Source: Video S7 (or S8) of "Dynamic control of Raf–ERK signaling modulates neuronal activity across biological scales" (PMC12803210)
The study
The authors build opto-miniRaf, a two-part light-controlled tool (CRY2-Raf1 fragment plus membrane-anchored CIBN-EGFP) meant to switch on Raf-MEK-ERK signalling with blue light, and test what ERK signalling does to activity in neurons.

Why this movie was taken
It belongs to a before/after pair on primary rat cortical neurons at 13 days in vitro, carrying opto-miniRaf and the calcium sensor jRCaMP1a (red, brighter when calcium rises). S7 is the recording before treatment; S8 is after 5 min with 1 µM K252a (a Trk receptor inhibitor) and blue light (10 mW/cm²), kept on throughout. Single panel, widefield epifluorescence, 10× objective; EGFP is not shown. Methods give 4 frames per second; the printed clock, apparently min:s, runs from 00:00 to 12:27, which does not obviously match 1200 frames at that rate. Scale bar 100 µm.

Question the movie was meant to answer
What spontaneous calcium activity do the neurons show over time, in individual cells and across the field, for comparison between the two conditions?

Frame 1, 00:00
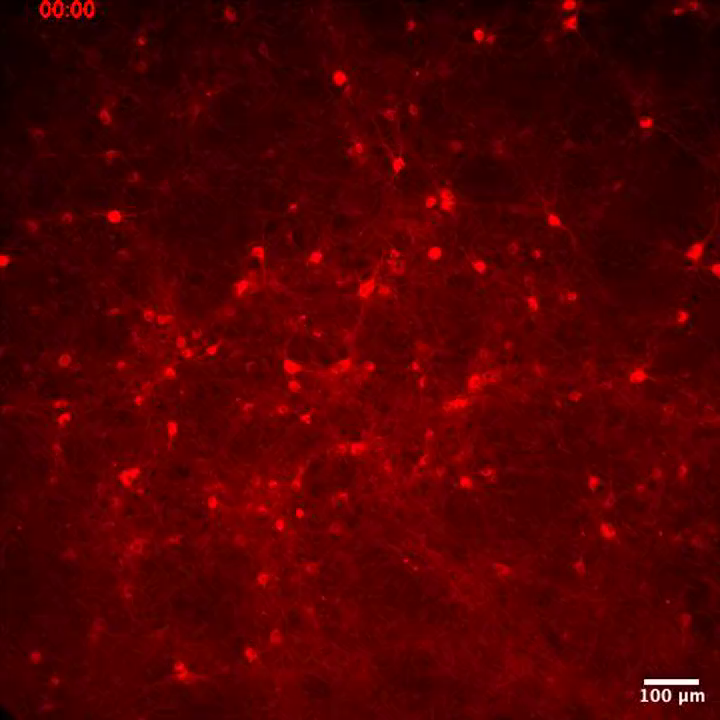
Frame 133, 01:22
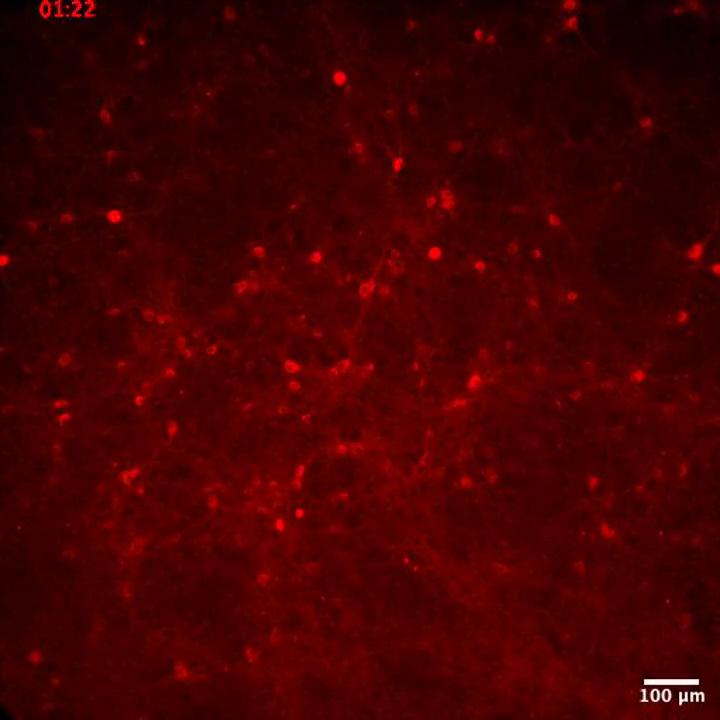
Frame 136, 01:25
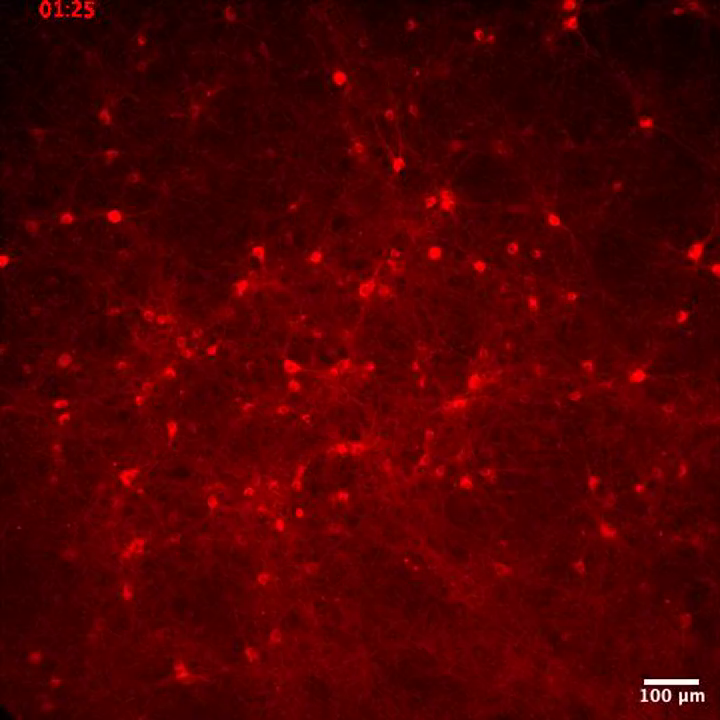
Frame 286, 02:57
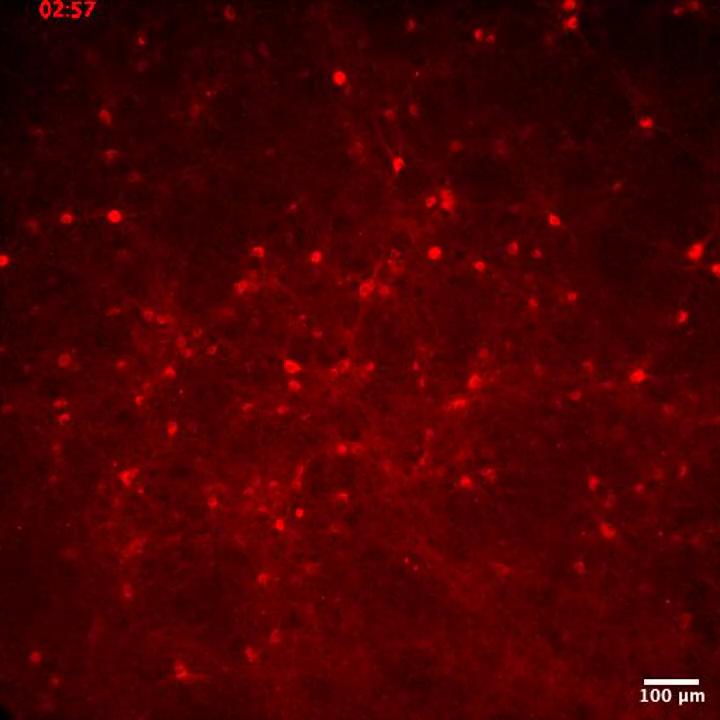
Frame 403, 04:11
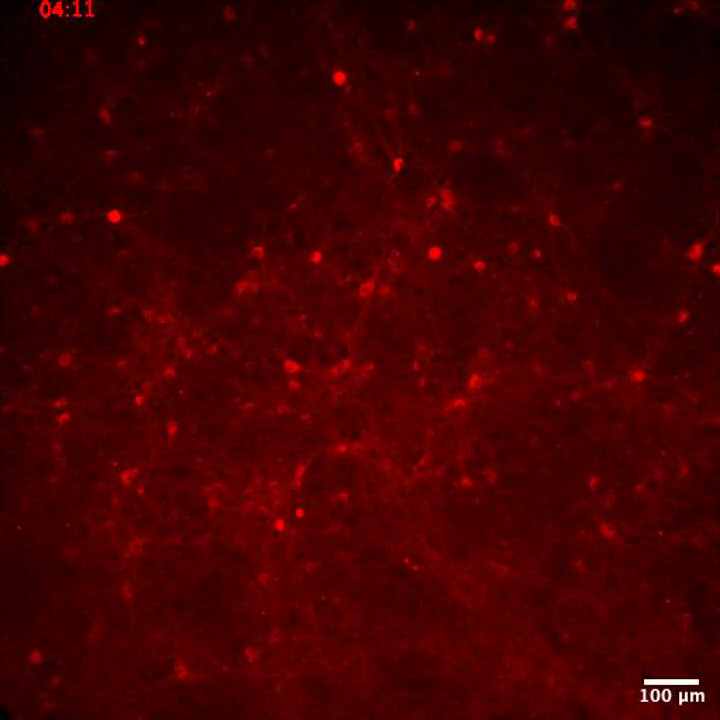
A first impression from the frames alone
Collective bursts roughly halve in size while single-cell and small-group firing persists. Measured neurite rises fall from an average of about 12% for the ten largest in the first third to 10% and then 7%, and rises of 6% or more number 20, 10 and 6. Yet the central neuron, the touching pair and the lone neuron below the midline still produce clear transients late (11:24, 12:04). Loss appears concentrated in network recruitment, not in the cells' ability to fire. Resting brightness drops only about 15%, which alone should not halve a fractional rise unless much of the resting light is non-sensor background. Inference: weaker recurrent synapses, stronger inhibition, adaptation, or run-down. The probable baseline of the same field did not decline this way, but one K252a-without-light recording and an untreated one also weakened, so neither ERK nor light can be credited.

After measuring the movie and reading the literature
Network bursts recruit fewer neurons as recording proceeds
Over twelve minutes after a Trk-blocking drug plus blue light, collective bursts in one neuron culture came to involve about one third to one half fewer cells, while individual cells went on firing between bursts; one other field given the drug without light weakened in a similar way.

What cannot be shown. There is one field per condition and no vehicle or light-only recording, so the cause of the decline is untested.

What happens. In this culture, recorded after K252a and under continuous blue light, collective calcium bursts shrink. The ten largest neurite rises average 11.9, 10.6 and 6.3% in successive thirds, and the absolute rise halves as well. The same field before treatment stays level at 10.8, 11.6 and 11.9%.

Why they shrink. The fall is mainly one of recruitment. The fraction of 385 somata answering the largest bursts drops from 0.265 to 0.132, or from 0.259 to 0.170 with a stricter bleach- and drift-corrected detector, and mean burst size falls at all three thresholds tried. Counting every small rise as well gives no significant trend, so the loss is of large events. In 70 cells measurable both ways, burst responses fall to 0.85 while transients between bursts stay at 1.02; at the highest threshold (44 cells) this difference is not significant. Single cells still fire strongly when 3-6% of the field is active. Drift, focus and bleaching are too small to explain this, and all quadrants weaken.

What else shows it. Of five other movies opened, only the other drug-treated one declines: K252a without light falls from 0.156 to 0.101 after drift correction (p 0.016; 0.058 at the highest threshold). None of the four untreated or baseline movies declines significantly, though the first dips late. Followed in the same cells, both treated movies begin busier than their baselines (16 against 10 bursts with light; 23 against 5 without) and then relax. With light, late bursts are smaller than baseline; without light they only return to it. I infer a treatment-linked decay that does not need light. Handling, progressive Trk block, and synaptic weakening against inhibition cannot be separated.

What the paper shows. Fig 3D and 3E rasters display the thinning, including a last fifth of 3E with no threshold-crossing burst but continued single-cell events. The passages read do not mention it, and the bar charts average each recording; Fig S2 covers only 100 s. A whole-recording ratio therefore depends on when one looks. The literature opened gives no such time course; K252a at a lower dose is reported to have no significant effect in normal oxygen.

Value. A modest finding: observation confirmed, recruitment reading supported in one field, mechanism open. The decisive test is a time-resolved reanalysis of the four recordings per condition, with vehicle and light-only controls.

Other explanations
1. Blue-light phototoxicity or light/ERK-driven run-down, specific to S8; blue-light toxicity in culture medium is known (PMC6946540). For: S8 falls more than S6 on the strict measure (0.68 against 0.78). Against: S6 without light also falls. About 15%; it may add to the effect.
2. Slow spontaneous non-stationarity or 560 nm imaging damage, independent of treatment. For: S1 (untreated) has a weaker last third (mesh top-ten 7.2, 8.4, 5.0%). Against: S1 rises first, and its size trend is not significant at any of three thresholds (p 0.08, 0.29, 0.67); S2, S5, S7 show none either. About 20%.
3. Bleaching or display scaling. Against: absolute rises halve while resting contrast falls 15-20%; sham attenuation is too small; S7 bleaches similarly without loss. Below 5%.
4. General loss of excitability or sensor saturation. Against: between-burst rate and amplitude are kept. Below 5%; a 10-15% fall in per-cell burst size remains in S8 (fewer spikes per burst, or residual neuropil mixing).

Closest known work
Nearest: PMC12803210 (opened; source): same experiment; rasters in 3D and 3E show the thinning. Left as new: the statement that it is loss of recruitment with between-burst firing kept, its presence without light, and the early excess in both treated fields.
PMC4444591 (passages opened): K252a 150 nM in hippocampal cultures; K252a alone did not significantly alter spontaneous activity in normoxia, but network activity was lost after hypoxia. Same drug and network readout; differs in dose (1 uM here), tissue and timescale, and gives no time course after addition. Its normoxia result speaks somewhat against a direct K252a effect.
PMC6946540 and PMC7642238 (passages opened): blue light and culture media are phototoxic or unphysiological for neurons; no declining burst recruitment in the passages read.
PMC3795681 (abstract only): adaptive mechanisms in network bursting with GABA-A blocked; not partial recruitment after Trk inhibition.

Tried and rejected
Noise-scaled event detection was set aside as the main measure: its cut-off moves with each movie's noise and nearly every soma counted as active. A first quiet-period comparison was too sparse in S8 (4-6 cells) and was replaced. Negative-going events were tried as a noise floor but track decays after bursts. Bleaching, drift, focus, saturation, repeated frames and regional loss were tested and do not explain the fall; S6 was re-measured after drift correction. Searches on sensor photoactivation, MEK/ERK inhibition and bursts, K252a and bursts, and phototoxicity with declining synchrony found no paper with this time course.

